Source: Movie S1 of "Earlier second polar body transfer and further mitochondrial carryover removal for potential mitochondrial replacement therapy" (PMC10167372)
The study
The authors take the second polar body (PB2), the small cell an egg extrudes after fertilisation, and fuse it to another fertilised egg whose own female pre-pronucleus has been removed. The PB2 supplies the maternal chromosomes but can also bring in some mitochondria ("carryover"). Fusion uses inactivated Sendai virus; fertilisation is by sperm injection. Work is in mouse and human eggs.

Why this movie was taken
It is part of the basic description of a living reconstructed mouse zygote after PB2 transfer. Single panel, confocal fluorescence over a transmitted-light view. Blue: DNA (Hoechst 33342), including male and female pronuclei. Red: mitochondria originally carried with the PB2 (MitoTracker). A title card comes first; a clock is printed, ending at 80 min. The matching figure shows 0, 20, 40, 60 and 80 min after reconstruction. The scale bar is unlabelled (50 µm in that figure; unsure here). Mouse strains and the exact timing of the transfer are not stated for this movie.

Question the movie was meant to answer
Where are the DNA and the PB2-carried mitochondria over time after reconstruction, and do their positions change?

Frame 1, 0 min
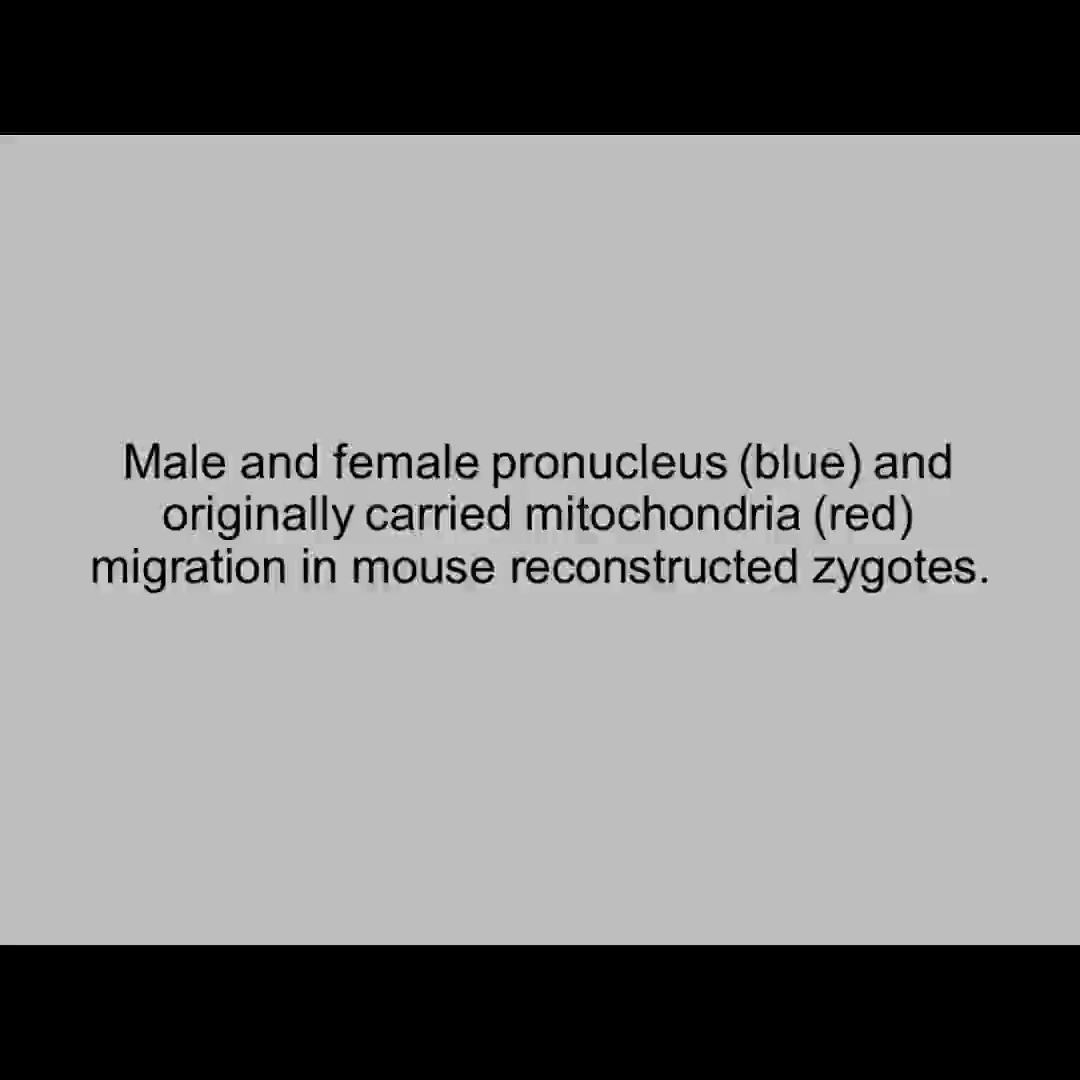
The system is a mouse zygote rebuilt from two cells: a fertilised egg that keeps its sperm-derived chromosomes but has lost its own female pre-pronucleus, and a second polar body whose haploid chromosomes replace it. Fusion by inactivated Sendai virus merges the two membranes, so the polar body delivers its cytoplasm, including mitochondria, along with its DNA. In ordinary mouse zygotes, each parental chromatin set decondenses inside a new envelope to form a pronucleus, and the two pronuclei then move inward from the cortex, driven by actin and microtubules, before the first mitosis. Mitochondria also travel on the cytoskeleton and often gather around pronuclei.

Hoechst marks all DNA, so it cannot by itself tell maternal from paternal. MitoTracker marks only the mitochondria carried in with the polar body, a small minority in an egg full of unlabelled ones. The movie asks whether these mitochondria stay at the fusion site, follow the maternal chromatin or disperse, which bears on how carried-over mtDNA might be shared between daughter cells.

This frame is only the title card, so no cell is visible and the zygote's state cannot yet be judged. The card's word "migration" is the authors' claim, still to be tested against the images.

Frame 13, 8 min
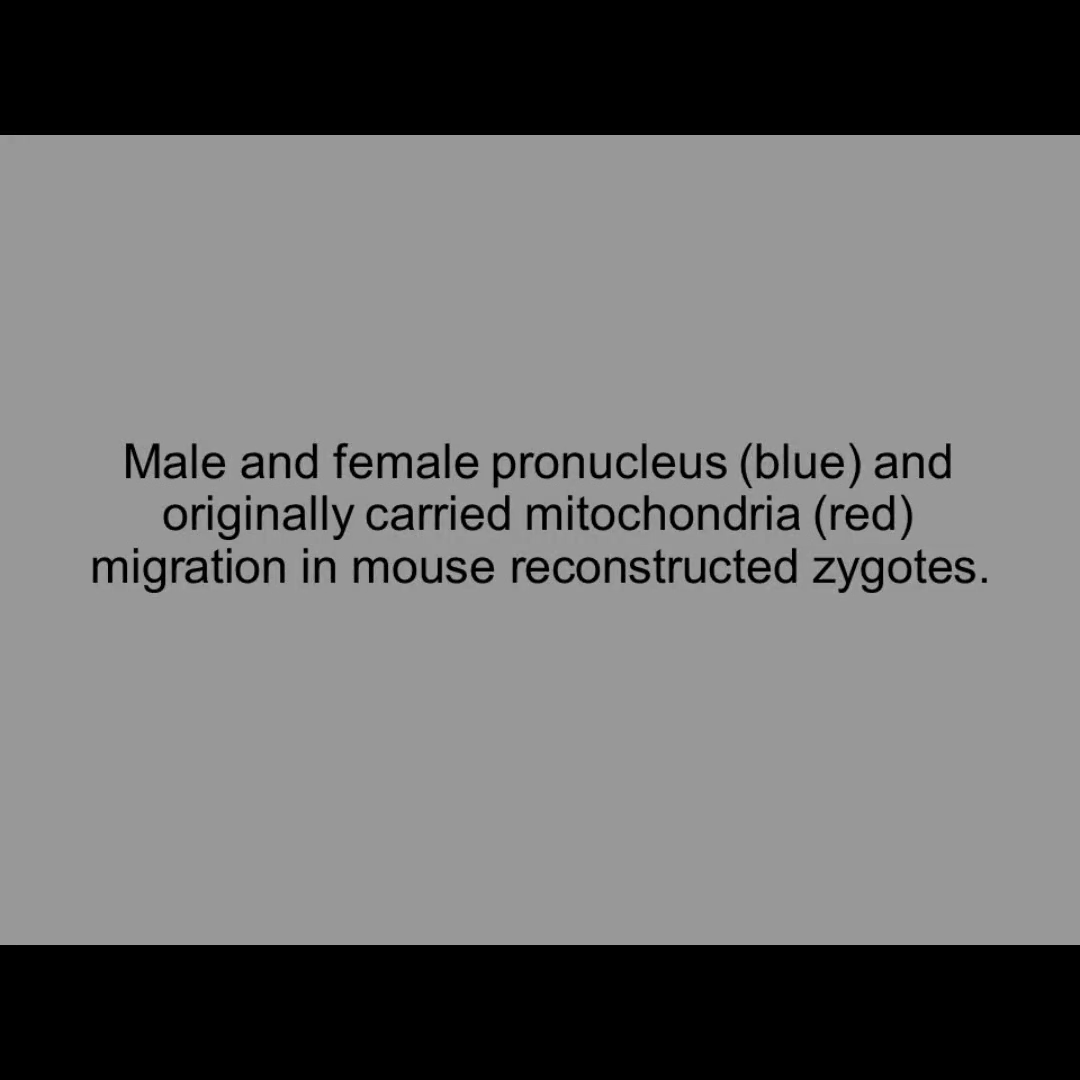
The zygote has not yet appeared: the title card is still up and only beginning to fade, so this interval says nothing about where the pronuclear DNA or the polar-body mitochondria are. The 8 minutes in the label come from the frame count and should not be read as 8 minutes of development after reconstruction; the zygote's age will have to come from the clock printed with the images.

The first cell image will matter most, because it sets the starting position. If the MitoTracker-labelled mitochondria begin as a compact group beside one Hoechst-stained mass near the cortex, that mass is probably the polar body's chromatin, and any later separation of the two could be followed from there.

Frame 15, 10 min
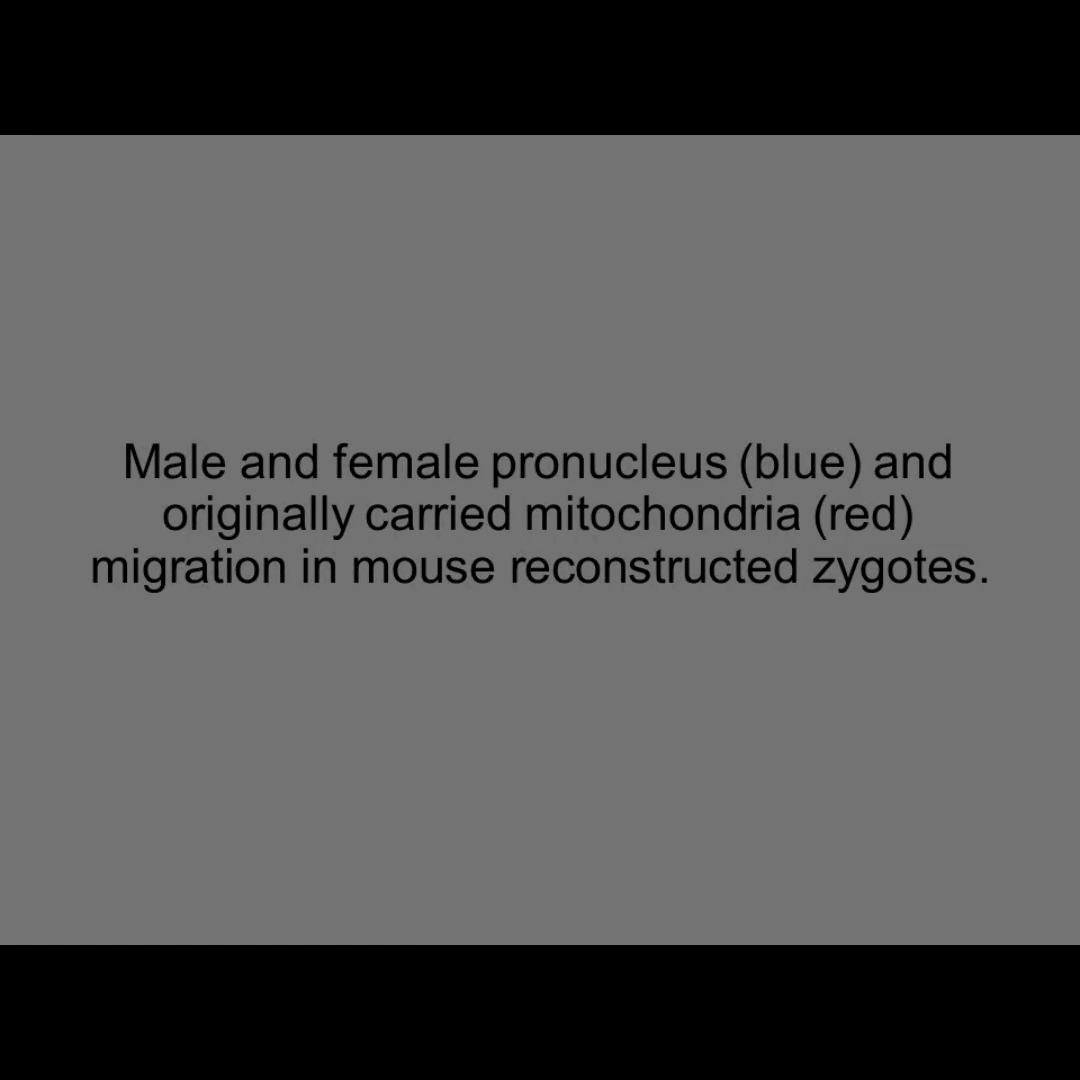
The zygote is still not in view: the title card is only fading further, so neither the pronuclear DNA nor the polar-body mitochondria can be placed, and nothing can be said about whether either has moved. The dimming is an editing transition and reports no change in Hoechst or MitoTracker signal.

One point is worth holding ready for the first cell image. Membrane fusion and mixing of contents are separate steps: once Sendai virus proteins open a pore, small molecules can equalise quickly, but organelles as large as mitochondria generally move through crowded egg cytoplasm only slowly unless motors or cytoplasmic flow carry them. A tight MitoTracker cluster at the start would therefore not mean that fusion had failed, and its later spread or displacement would probably reflect transport inside the zygote.

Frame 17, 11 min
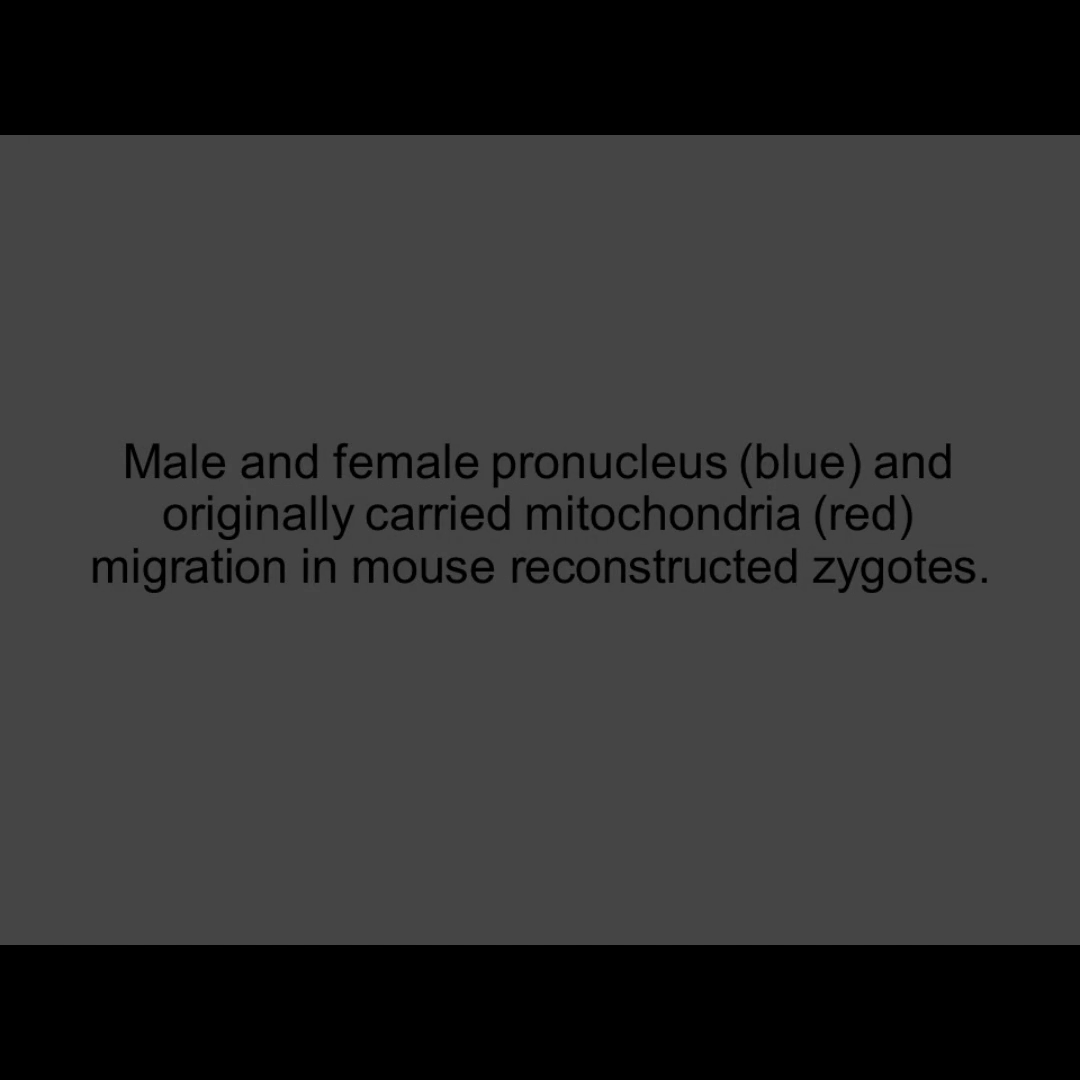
The zygote is still hidden behind the fading title card, so this interval shows nothing about its DNA or the mitochondria carried in by the polar body, and neither can be said to have moved or stayed put.

One caution will matter once the cell appears. Many MitoTracker dyes accumulate in mitochondria because of their membrane potential, and some can leak out if that potential falls. A later weakening or spread of MitoTracker signal could therefore come from the labelled mitochondria dispersing, from their leaving the imaged plane, or from dye passing to the egg's own mitochondria. Displacement of a compact, still-bright cluster would be stronger evidence that the polar-body mitochondria themselves are being transported.

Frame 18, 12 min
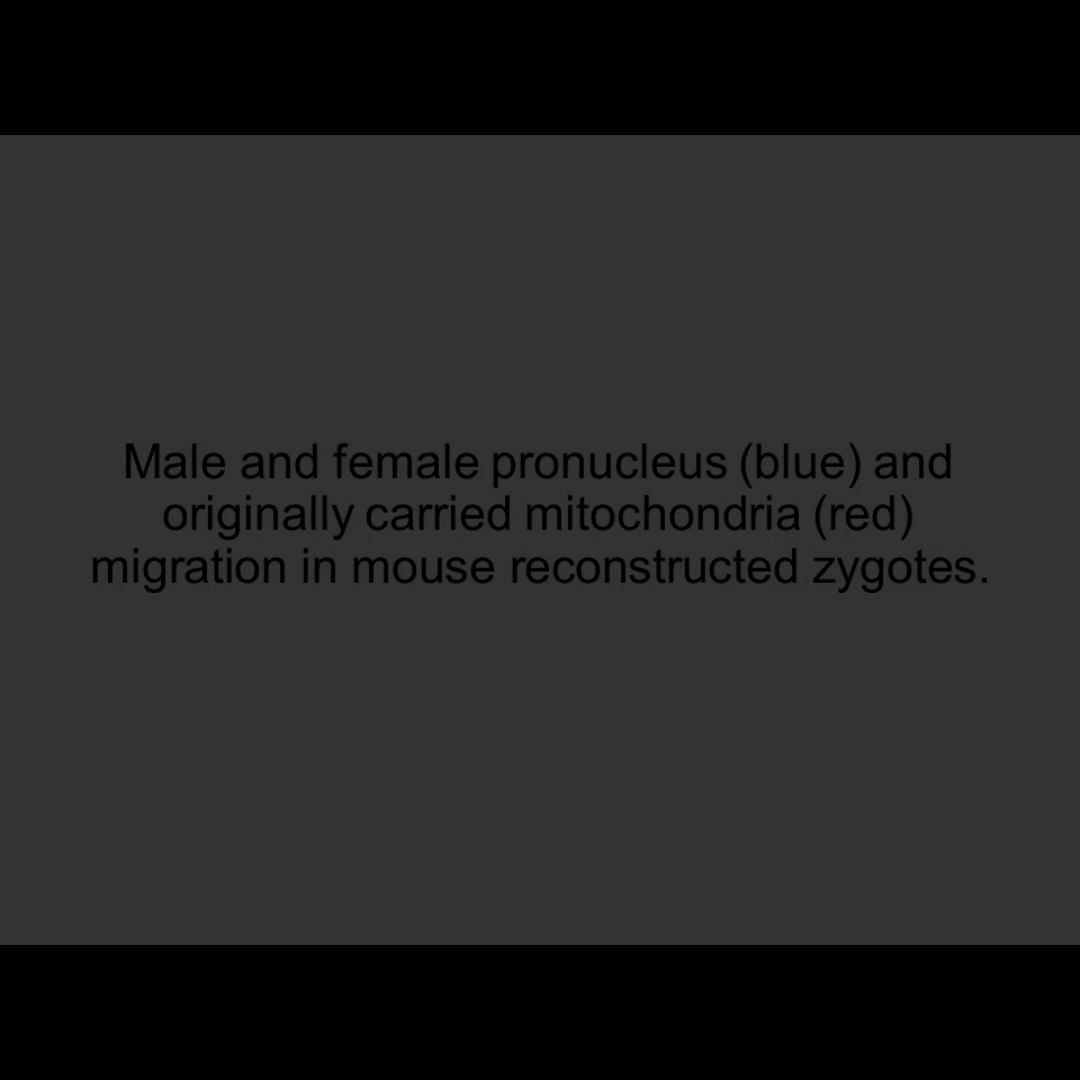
The zygote is still out of view: only the darkening title card is present, with no trace of a cell behind it, so the movie does not yet show where the DNA or the polar-body mitochondria lie, or whether they have moved.

Telling the two parental DNA masses apart will need care once they appear. In ordinary mouse zygotes the male pronucleus usually becomes the larger, and the female one forms near where the second polar body was extruded. Here the maternal chromatin enters wherever the polar body was fused, so the usual position may not apply, and size may mislead if polar-body chromatin decondenses on a different schedule. Hoechst would also stain any polar-body remnant left outside the zygote. Close association with MitoTracker-labelled mitochondria at the start would be the best clue to the maternal set, though not proof.

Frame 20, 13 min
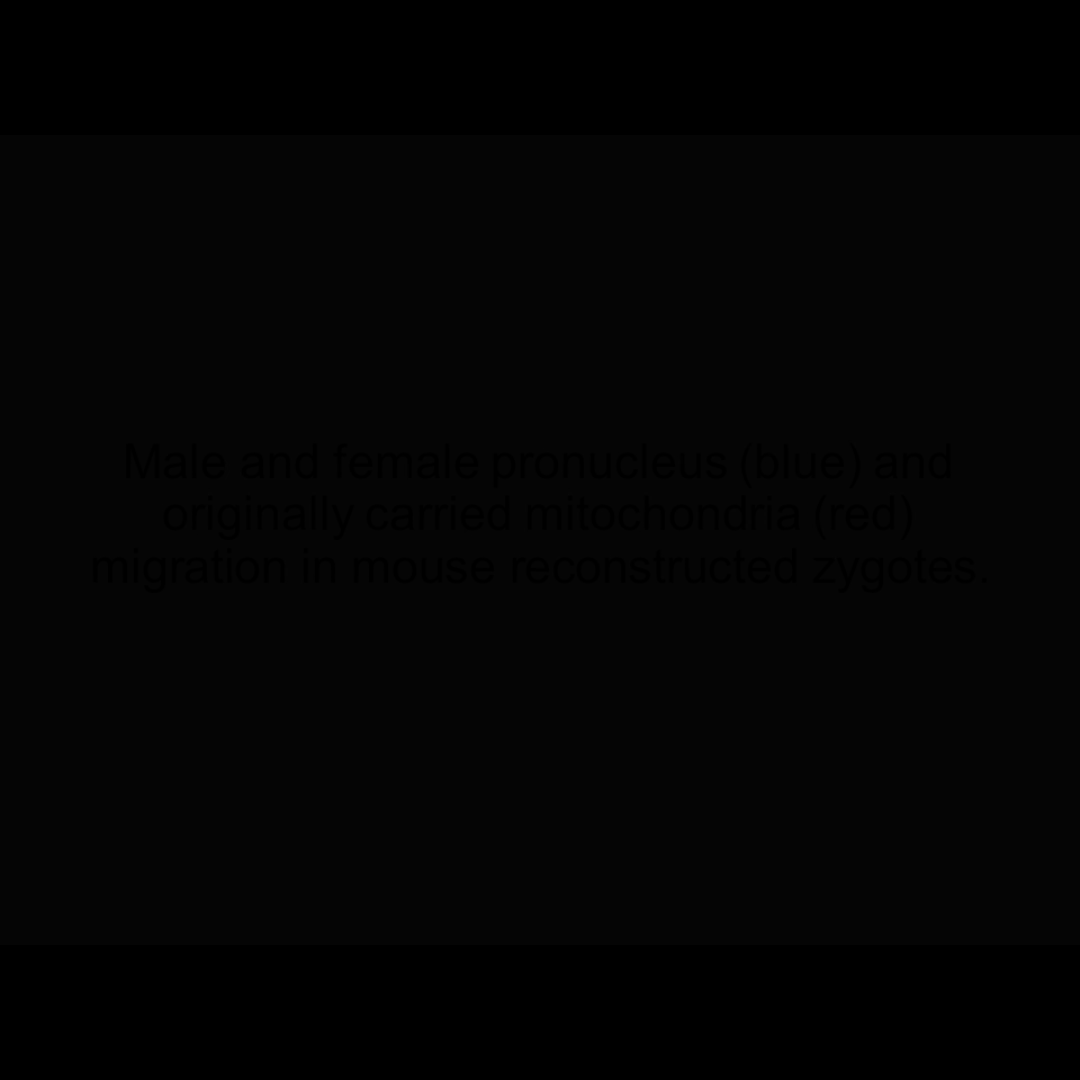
The zygote has still not appeared: the title card has faded almost to black with nothing behind it, so the positions of the pronuclear DNA and the polar-body mitochondria remain unknown, and no movement of either can be claimed.

When the cell does appear, "migration" will need a reference inside the zygote itself. A mouse zygote can turn within its zona pellucida, and the whole egg can roll in the dish, which would carry the DNA and the labelled mitochondria along together without any transport through the cytoplasm. True inward movement would shorten the distance from a DNA mass to the nearest cortex, or bring the two DNA masses closer together. Likewise, MitoTracker-labelled mitochondria that change their distance from both the cortex and the DNA would probably be moving independently, although a single optical plane could miss movement in depth.

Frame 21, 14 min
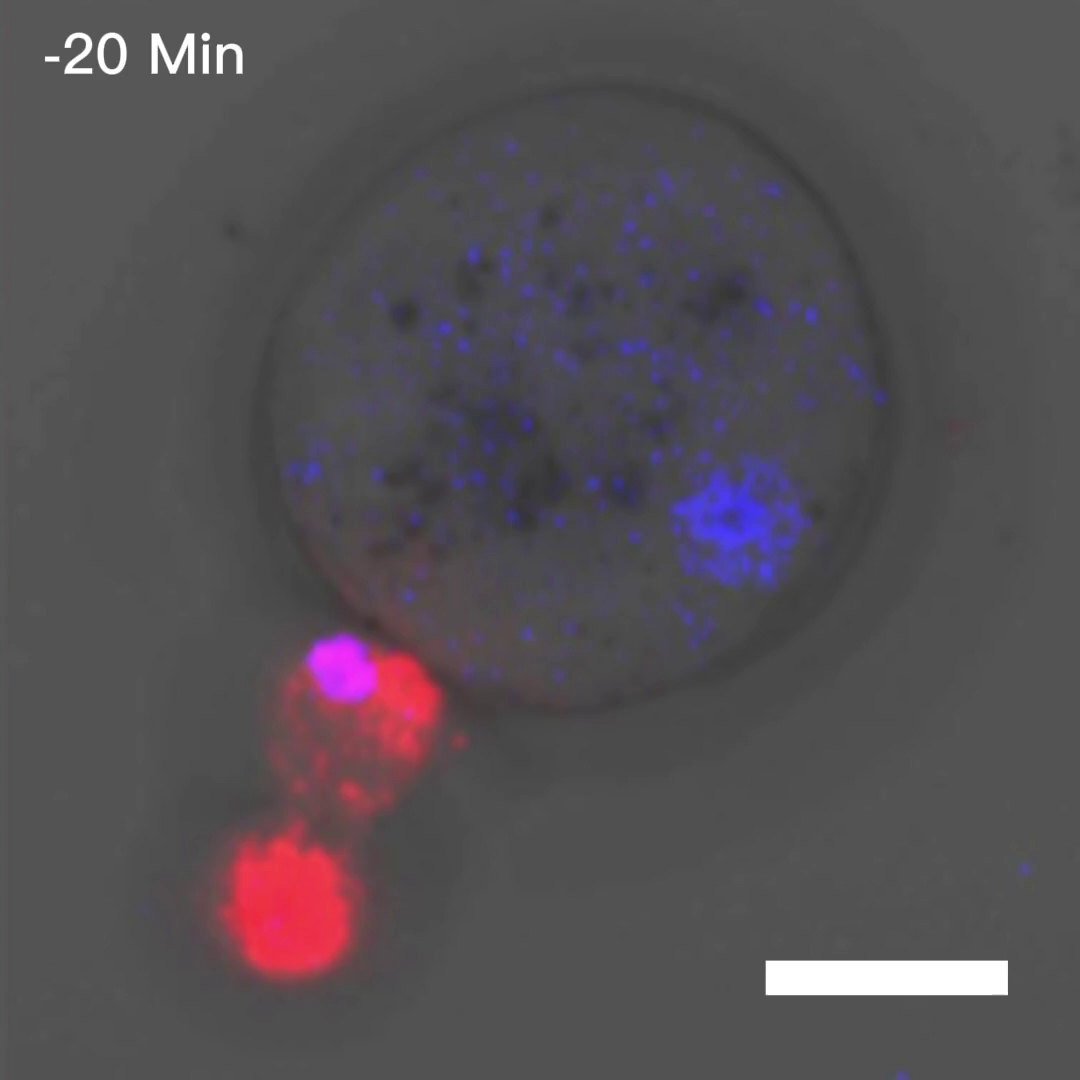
The two cells have not yet merged, so this gives a true before-state: the printed clock reads −20 min. The polar body is pressed against the egg, which keeps its own rounded outline. Its chromatin is a small, dense Hoechst mass, about 8 µm across if the egg is a typical 80 µm, on the side facing the egg. MitoTracker-labelled mitochondria surround it and are also densest toward the contact.

The egg holds one larger, loosely textured Hoechst mass near its cortex, about 12 µm wide and probably the decondensing paternal chromatin, since the female pre-pronucleus was removed. Location therefore separates the parental sets better than size could. Hoechst specks across the egg may be mitochondrial DNA or background dye.

A second, even more strongly MitoTracker-labelled body without an obvious nucleus is joined to the polar body's far end. In the authors' operation movie the polar body is cut out with egg cytoplasm attached through the spindle, and a residue still hangs from its outer end during fusion, so this is probably that kind of leftover, though it is larger here. The faint MitoTracker haze under the egg's nearest cortex stops at the egg's edge, which favours dye already in the egg over in-plane glow; early mixing or light from another depth remains possible.

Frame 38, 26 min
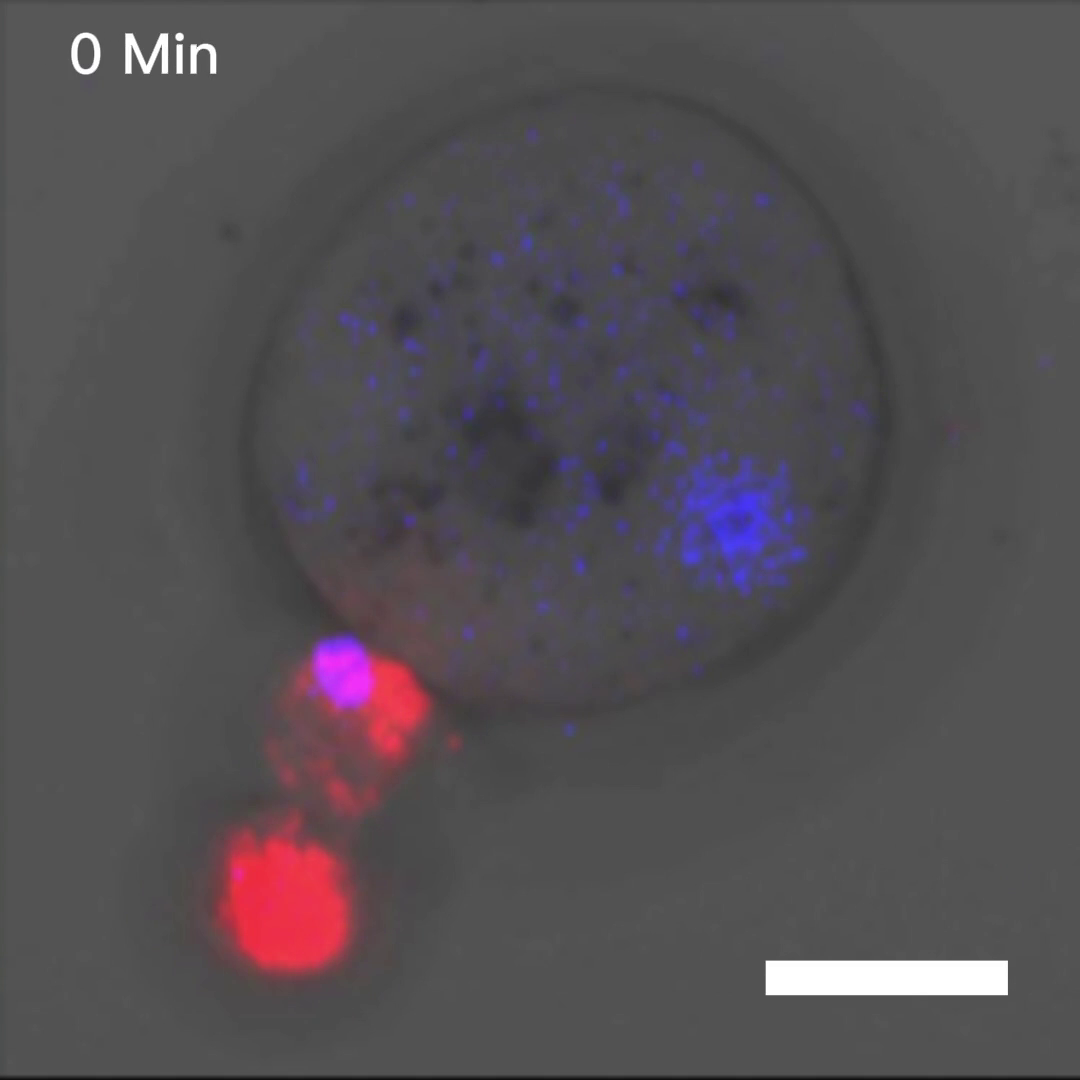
The polar body and egg are still separate cells in outline as the authors' clock reaches 0 min: after 20 clock minutes the polar body bulges outside the egg, keeping its bright mitochondria and its chromatin. The MitoTracker haze beneath the contact is almost unchanged. It is no brighter at the cortex and reaches at most about 2 µm deeper, so it gives no clear sign that mixing has begun or sped up.

The haze is smooth rather than granular and confined to the egg, so it probably reports dye or other small material that had already entered, more than mitochondria in transit. Work on other cells shows MitoTracker can pass between cells without any mitochondria moving (PMC13030966). A narrow fusion pore is possible, but the movie cannot tell it from leaked dye or from glow at another depth.

The maternal chromatin stays compact against the egg, slightly narrower, perhaps because it has turned. The presumed paternal chromatin keeps its place and size near the cortex and looks a little looser, which could be decondensation or focus. Neither DNA mass has migrated yet.

